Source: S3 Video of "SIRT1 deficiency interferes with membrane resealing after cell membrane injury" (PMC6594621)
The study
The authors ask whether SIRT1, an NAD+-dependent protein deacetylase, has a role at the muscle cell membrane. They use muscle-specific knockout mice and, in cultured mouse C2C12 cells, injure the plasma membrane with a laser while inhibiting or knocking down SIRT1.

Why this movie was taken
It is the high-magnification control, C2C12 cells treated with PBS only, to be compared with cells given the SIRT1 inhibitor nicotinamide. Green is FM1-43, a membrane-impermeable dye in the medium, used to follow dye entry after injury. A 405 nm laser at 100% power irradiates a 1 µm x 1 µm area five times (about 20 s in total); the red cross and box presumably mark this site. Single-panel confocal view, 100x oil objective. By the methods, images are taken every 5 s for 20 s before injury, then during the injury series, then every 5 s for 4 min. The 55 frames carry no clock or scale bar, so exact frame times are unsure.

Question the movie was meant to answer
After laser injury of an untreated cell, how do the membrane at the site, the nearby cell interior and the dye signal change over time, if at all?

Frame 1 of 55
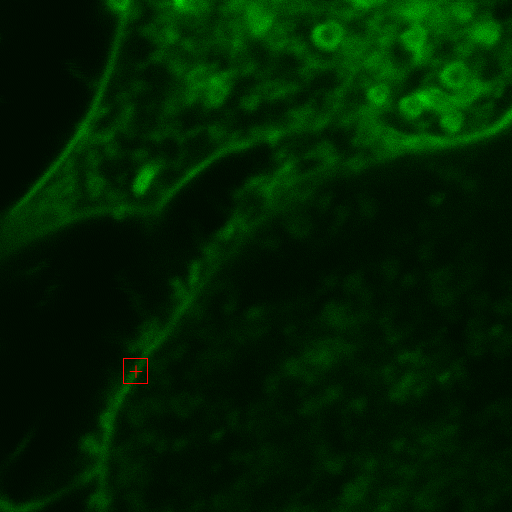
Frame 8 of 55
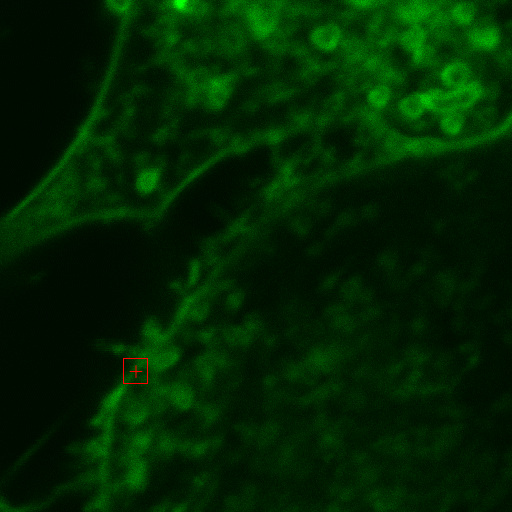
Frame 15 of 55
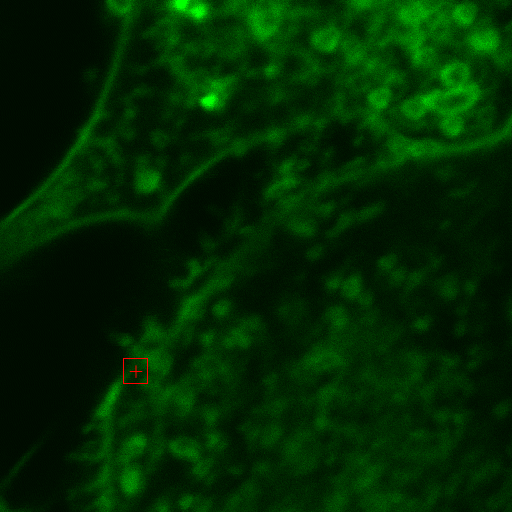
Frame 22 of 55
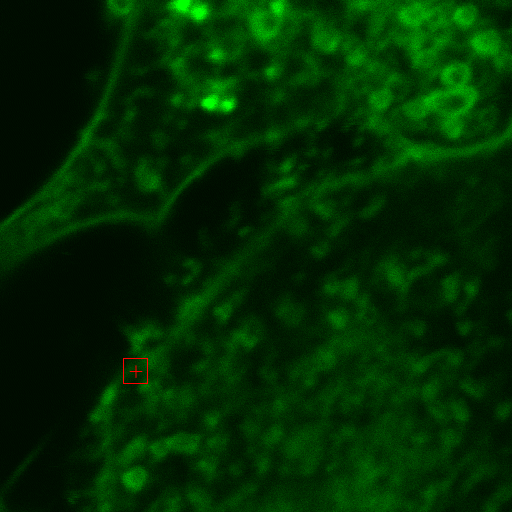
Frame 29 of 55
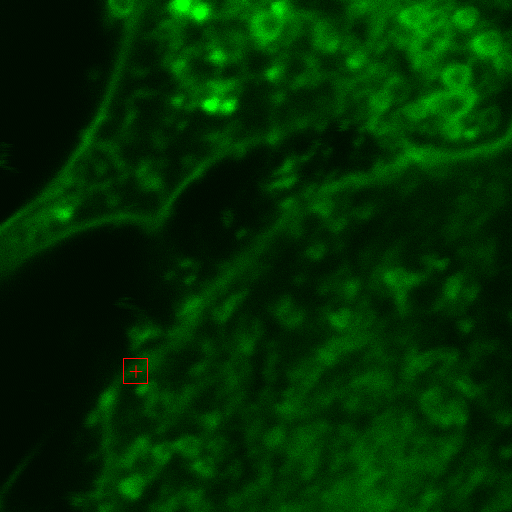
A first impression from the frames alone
The membrane mesh bridging the two cells thins out and leaves an open cleft while the facing cell borders barely move. Seen: in frames 1-5 hazy, dye-positive mesh spans the space between the cells, with only a small dark pocket. The pocket is clearer by frame 7 and enlarges through frames 15-29. By frames 43-55 most of the cleft is dark and bounded by two separate edges. The borders stay in about the same places, so the main change is loss of the material between them and not the cells moving apart. Inference: fine protrusions or adhesive bridges may detach, retract, or be shed after wounding, at a site well away from the hole. Ca2+-driven cortical contraction or a change in adhesion could do this. The pocket is already visible and perhaps growing before injury, so spontaneous remodelling, dye or light effects, or a slight axial shift are real alternatives. The earlier notes mention only fading specks.

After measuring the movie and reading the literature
Gap beside a wounded cell slowly clears
In one laser-wounded muscle cell the fine membrane fringe between it and its neighbour fades while the wounded cell's edge draws back by less than a micrometre, but the fading had already begun before the wound, so the wound is not shown to be its cause.

Whether the wound causes this clearing is not shown. The needed tests (sham-scanned pairs, z-stacks, a longer baseline, actin, Ca2+ and adhesion markers) are not available, and the one timing test possible came out largely against a pure wound effect.

In this control movie a wounded myoblast faces a neighbour across a cleft spanned by short, worm-like protrusions and, at the upper right, a denser mesh. The first reader saw this material thin out. That is real in this one cleft: fringe signal falls to about a quarter and mesh signal to 0.42, while the neighbour's border stays at 0.92. Background is flat and cell signal rises, so bleaching and scaling do not explain it.

The claim that both borders stay put is partly wrong. The wounded edge recedes 14-28 px. The upper region shifts about 8 px the same way, leaving about 6-20 px, or 0.25-0.8 µm if the box is 1 µm. One protrusion, the only one followed, splits into beads over frames 16-30.

The wound appears at frame 6. Mesh and fringe were already fading at 0.8 and 2.7 % per frame; later rates at most about double, and the fringe paused in frames 6-10. Dark area already grew before injury at 3 of 4 thresholds. One of two clean edge tracks also moved before injury. This meets part of the reader's refutation test.

Other movies give limited help. Clearing of a cleft mesh repeats in 0 of 5 opened. A receding wounded edge is visible by eye in S2, S4 and S10, all SIRT1-inhibited or knocked down, but in neither other control, S1 nor S9. S4 bridges look beaded, though the beading index is not monotonic; the S10 gap does not clear. S9, with almost no dye entry, keeps its bridges. Severity and treatment are confounded, one cell each.

The most likely single account, at about 45%, is wound-associated withdrawal of the margin with fringe left behind, on top of existing remodelling. Spontaneous or light-driven change (about 33%) and shift out of plane (about 18%) remain serious. Contraction, Ca2+ and lost adhesion are untested.

The paper plots membrane position at the wound (Fig 3f, 3m) and its Fig 3e crop appears to omit most of the cleft. Beading and scission of protrusions are known from a review opened in part. What is left is a single-cell example worth a sham control, no more.

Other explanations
1) Spontaneous remodelling or 488 nm/FM1-43 light effects. For: fading of 0.81 and 2.68 %/frame before the wound; dark area growing at 3 of 4 thresholds. Against: rates about double later; S9 bridges persist under the same imaging, though in another cell. About 33%.
2) Axial or lateral shift, or rounding/swelling moving the fringe out of plane. For: single plane; about 8 px common shift; 4% step in the neighbour's border. Against: the border then stays at 0.92, and beads form in plane. About 18%.
3) Bleaching or dye depletion. Against: neighbour border and background flat, cell signal rising. About 4%.
4) Specific loss of cell-cell adhesion (a mechanism within the wound-caused case). Untested; no adhesion marker, and the lower fringe does not visibly join both cells.

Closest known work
Nearest, PMC6594621 (opened, source): same movies; reports membrane recession at the wound, mainly under SIRT1 inhibition. Left as new: fading of the cleft fringe and edge recession away from the wound in one control cell.
PMC11257967 (opened in part): review; protrusions can take beads-on-a-string form, and pulling by neighbour contact is considered a force for tip scission. Same kind of process, not laser wounding.
PMC6636100 (opened in part): cytoskeleton after laser wounding in HeLa cells; passages read say nothing on cleft protrusions.
PMC11103717 (opened, no match): migrasome methods; not used.
PMC11473597 and PMC10200693 (search abstracts only): migrasomes on retraction fibres; membrane patches left behind. Leads, not tests.
Searches 25-27, 31, 32 and 37 (title/abstract) showed no report of cleft-protrusion loss after single-cell laser wounding.

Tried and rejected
Bleaching, scaling, duplicate frames, saturation: rejected. Clean change-point at frame 6 in fringe signal: not supported. 'Dark area starts only after injury': holds at 1 of 4 thresholds. 'Little pre-injury edge motion': holds at 1 of 2 clean tracks. Automatic ridge tracking: failed or jumped at most other seeds and for early frames of lines B-D. Jitter as general proof of free specks: inconclusive. S4 beading index: peak variation 0.44 before, 0.25 at frame 20, 0.56 at frame 55, not monotonic; the S4 bridge also moved 153 to 158 px before the wound, then 173 at frame 6 (tracker may switch structures). S10 as a repeat of clearing: rejected. The S4, S2 and S10 recessions were judged by eye, not tracked.

